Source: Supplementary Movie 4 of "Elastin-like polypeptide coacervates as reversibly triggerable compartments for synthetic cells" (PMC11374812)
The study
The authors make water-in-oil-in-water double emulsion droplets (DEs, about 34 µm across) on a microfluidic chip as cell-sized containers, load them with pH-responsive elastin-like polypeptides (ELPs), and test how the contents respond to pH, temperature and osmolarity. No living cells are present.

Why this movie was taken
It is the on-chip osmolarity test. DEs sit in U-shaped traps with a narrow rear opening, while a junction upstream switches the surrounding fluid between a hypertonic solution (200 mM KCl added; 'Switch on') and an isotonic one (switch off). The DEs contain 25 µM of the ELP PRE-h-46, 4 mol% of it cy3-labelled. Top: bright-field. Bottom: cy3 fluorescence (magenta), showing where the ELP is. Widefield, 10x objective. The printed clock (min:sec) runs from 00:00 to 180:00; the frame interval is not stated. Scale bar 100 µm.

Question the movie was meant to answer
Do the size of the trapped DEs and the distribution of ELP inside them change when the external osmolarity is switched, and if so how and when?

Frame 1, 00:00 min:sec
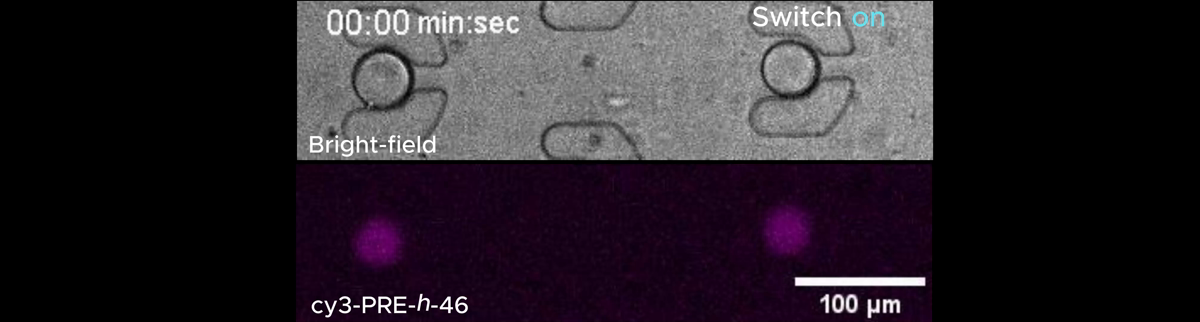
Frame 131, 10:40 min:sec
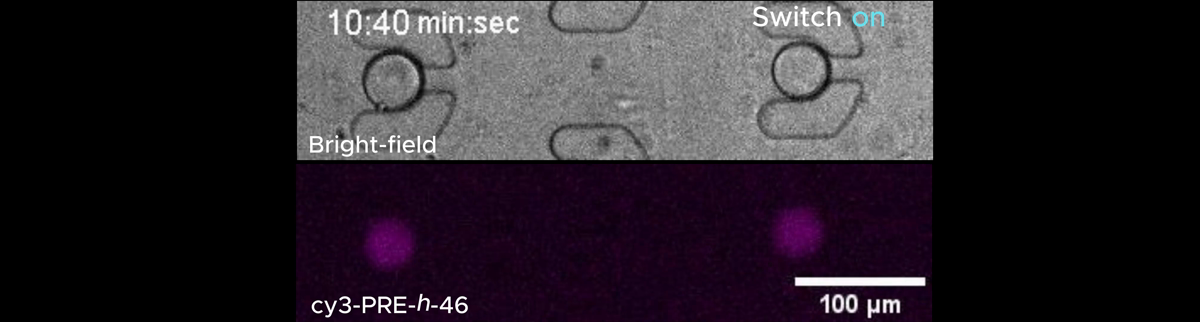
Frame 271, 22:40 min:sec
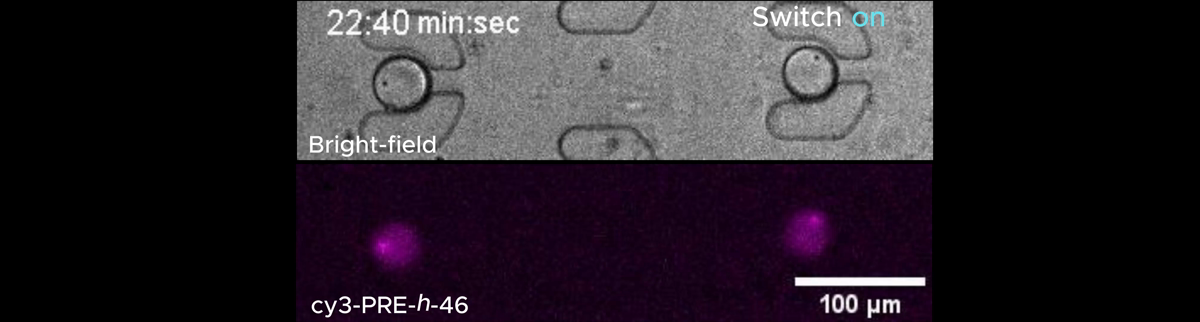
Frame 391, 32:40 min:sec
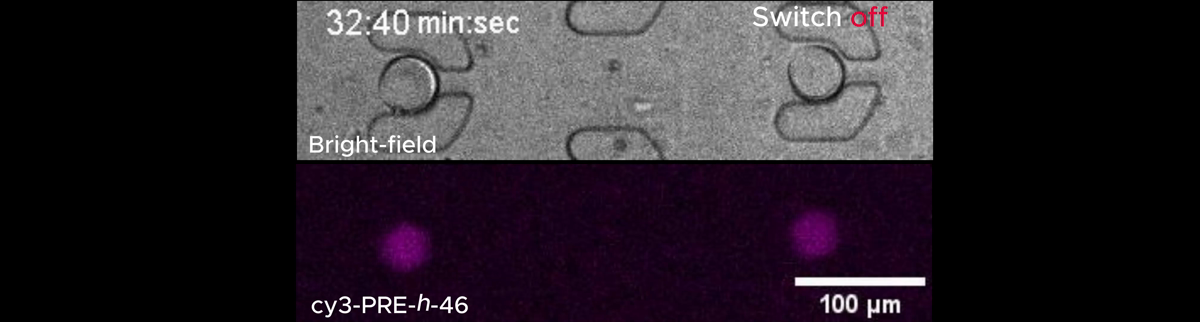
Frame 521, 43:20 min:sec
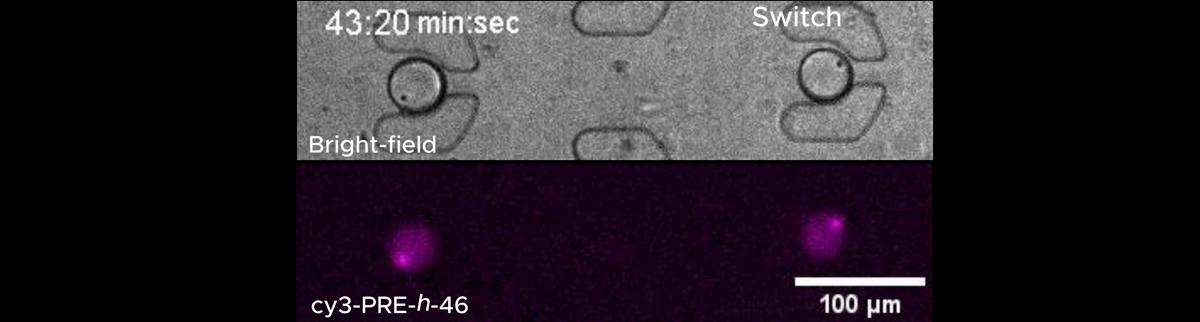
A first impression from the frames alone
A volume loss of only about 15-20% carries a weakly concentration-dependent ELP across its phase boundary. Seen: in round 1 the diffuse cy3 brightens by about a quarter and droplet volume falls by roughly 15-20% before each core holds an ELP-rich body, and the change reverses. Established in the notes: this polymer family depends sharply on pH and only weakly on its own concentration, and NaCl raised the transition temperature of a sister polymer. A modest concentration step is therefore a surprisingly small push. Inference: either the cores were loaded very close to the boundary, or water loss also shifts internal pH or buffer ionisation (for example through concentrated buffer, or acid or base crossing the oil) and that is the real trigger. The container would then convert an osmotic input into a pH-like output.

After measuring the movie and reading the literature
Losing about 15% water condenses a synthetic protein
In two trapped artificial cells, losing only about one-ninth to one-fifth of the water was enough for the dissolved protein to gather into a droplet, which suggests, but does not prove, that they already sat close to the tipping point.

The tests that would settle the cause (an internal pH dye, sucrose instead of KCl, bulk turbidity of core solution concentrated 1.2-fold at fixed pH) are absent and cannot be run from this movie. What follows is observation plus inference.

These droplets are artificial cells: a watery core holding an elastin-like polypeptide (ELP), wrapped in oil. Salty fluid outside pulls water out and the ELP gathers into one body.

The reader's observation holds. In round 1 both droplets shrink from about 11 min and show a body at about 19 min. Volume is then down 11-13%, or 14-17% if the oil volume is fixed; diffuse cy3 is up by about a quarter in the fit and a fifth at the core centre. In round 5, again from a well-recovered core, the loss is 15-18%. The body dissolves in four of four rounds with an off phase.

Is concentration the driver? While homogeneous, the diffuse signal rises roughly as conservation predicts. Onset brightness agrees within 4% in five rounds. But rounds 2-4 begin almost at threshold, cy3 fades by 3-10%, and round 5 needs a 5-9% smaller volume, so the threshold is constant only to about 10%. After onset the diffuse level mostly stops rising while shrinkage continues, as in a saturated solution. It does not need a second trigger, though it does not exclude one.

Is the step surprising? Given the nominal recipe, yes. This ELP's transition is quoted at about 58 C at pH 7.4, or pH 5.1 at 21 C; microscopy in the sister paper found pH 5.8-5.97 and calls concentration dependence weak. So the cores were probably already poised, for reasons not seen. They had been cycled twice before the film starts.

The pH-like reading has no direct support. Both outside fluids are buffered at pH 7.4 and the diffuse phase is not emptied as with acid. A drift of a few hundredths of a unit cannot be excluded.

Evidence against a simple fixed boundary: in round 5 the diffuse level drops 11-16% in both droplets with about 0.5% radius change, and four of ten left-droplet windows in earlier rounds are 7-11% low. Salt, slow equilibration, pH or sampling error (6-8%) could do this.

The source paper states the cause but plots only intensity spread; Figs 1 and 4 and the supplement add nothing on it. Osmotic crossing of a phase boundary is known in vesicles and cells. What is new is the numbers, from two droplets, and a puzzle about the loading conditions.

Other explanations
1. Internal pH drop is the real trigger. Probability 0.1. For: pH switch is very sharp (under 0.06 units by microscopy); diffuse phase falls late in round 5; nominal concentration change looks too small. Against: both outside fluids are 50 mM phosphate pH 7.4; concentrating the buffer 1.2-fold should shift pH only a few hundredths (my estimate); the diffuse phase is not emptied as in the pH 1 panel of Fig. 2b. Untested.

2. Co-concentrated salt lowers the saturation limit. Probability 0.4 as a substantial contributor inside the best explanation, not exclusive of it. For: named by the authors; diffuse level falls below onset in round 5. Against: mostly flat level in rounds 1-4; sister paper reports that a higher-NaCl buffer raised Tt of PRE-h-43 by 10 C, opposite in sign to the source's statement for NaCl.

3. Mild supersaturation and slow equilibration. Probability 0.3 as cause of the round 5 fall. For: fall with almost no radius change. Against: in rounds 1-4 the last faint body disappears at diffuse levels (3.16-3.59) close to onset, not at the depleted level.

4. Measurement artefact. Probability 0.05 for the main observation: two radius measures, two droplets agree, and the loss survives separation of optical states. Probability 0.3 for the round 5 fall: position error is 6-8%.

5. Flattening in the chip. Stated height 20 um, fitted cores about 40 um wide against mean DE diameter 34 um. A pancake would make the loss only about 8-12%. The profile fits a sphere better than a flat disc, not decisive. The step stays modest either way.

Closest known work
Nearest: PMC11374812 (source, opened). Same experiment and same stated cause. What is left as new: only the numbers (volume loss and brightness at onset, their repeatability, the diffuse level afterwards).
PMC10540133 (opened in passages): same polymer family; sharp pH switch, concentration influence on Tt 'relatively weak' (its Figure S4 not seen), higher-NaCl buffer raised Tt of PRE-h-43. No osmotic trigger in the passages read.
PMC6465328 (review, opened in passages): PEG-dextran in giant vesicles crosses from one to two phases on hypertonic deflation. Same principle, other polymers and container.
PMC7948973 (review, opened in passages): hyperosmotic shrinkage reversibly condenses proteins in cells, many thought poised. Same idea in living cells.
PMC7187140 (not opened, abstract opening only): reversible pH-triggered coacervates in vesicles.
Searches; titles and abstracts only.

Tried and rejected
- Right-droplet cy3 tracking that jumped to the scale bar: discarded.
- Sphere-fit diffuse level as proof of a pinned diffuse phase: rejected as the sole measure, since a large body contaminates the fit; replaced by level opposite the body with geometry-matched controls.
- 'Diffuse phase strictly pinned': rejected; it fails in round 5 and in 4 of 10 left windows of rounds 1-4.
- 'One fixed onset concentration, 2% spread, five independent tests': narrowed after a check to about 10%, with two strong tests, because of dye drift, smaller onset volume in round 5 and rounds 2-4 starting near threshold.
- Whole-range ring radius as volume measure: corrected for an optical step at fluid arrival.
- Switch labels as timing: rejected, responses precede four of five labels.
- Lever-rule amount of condensed ELP: too weak (peak blur, display scaling, changing total cy3).

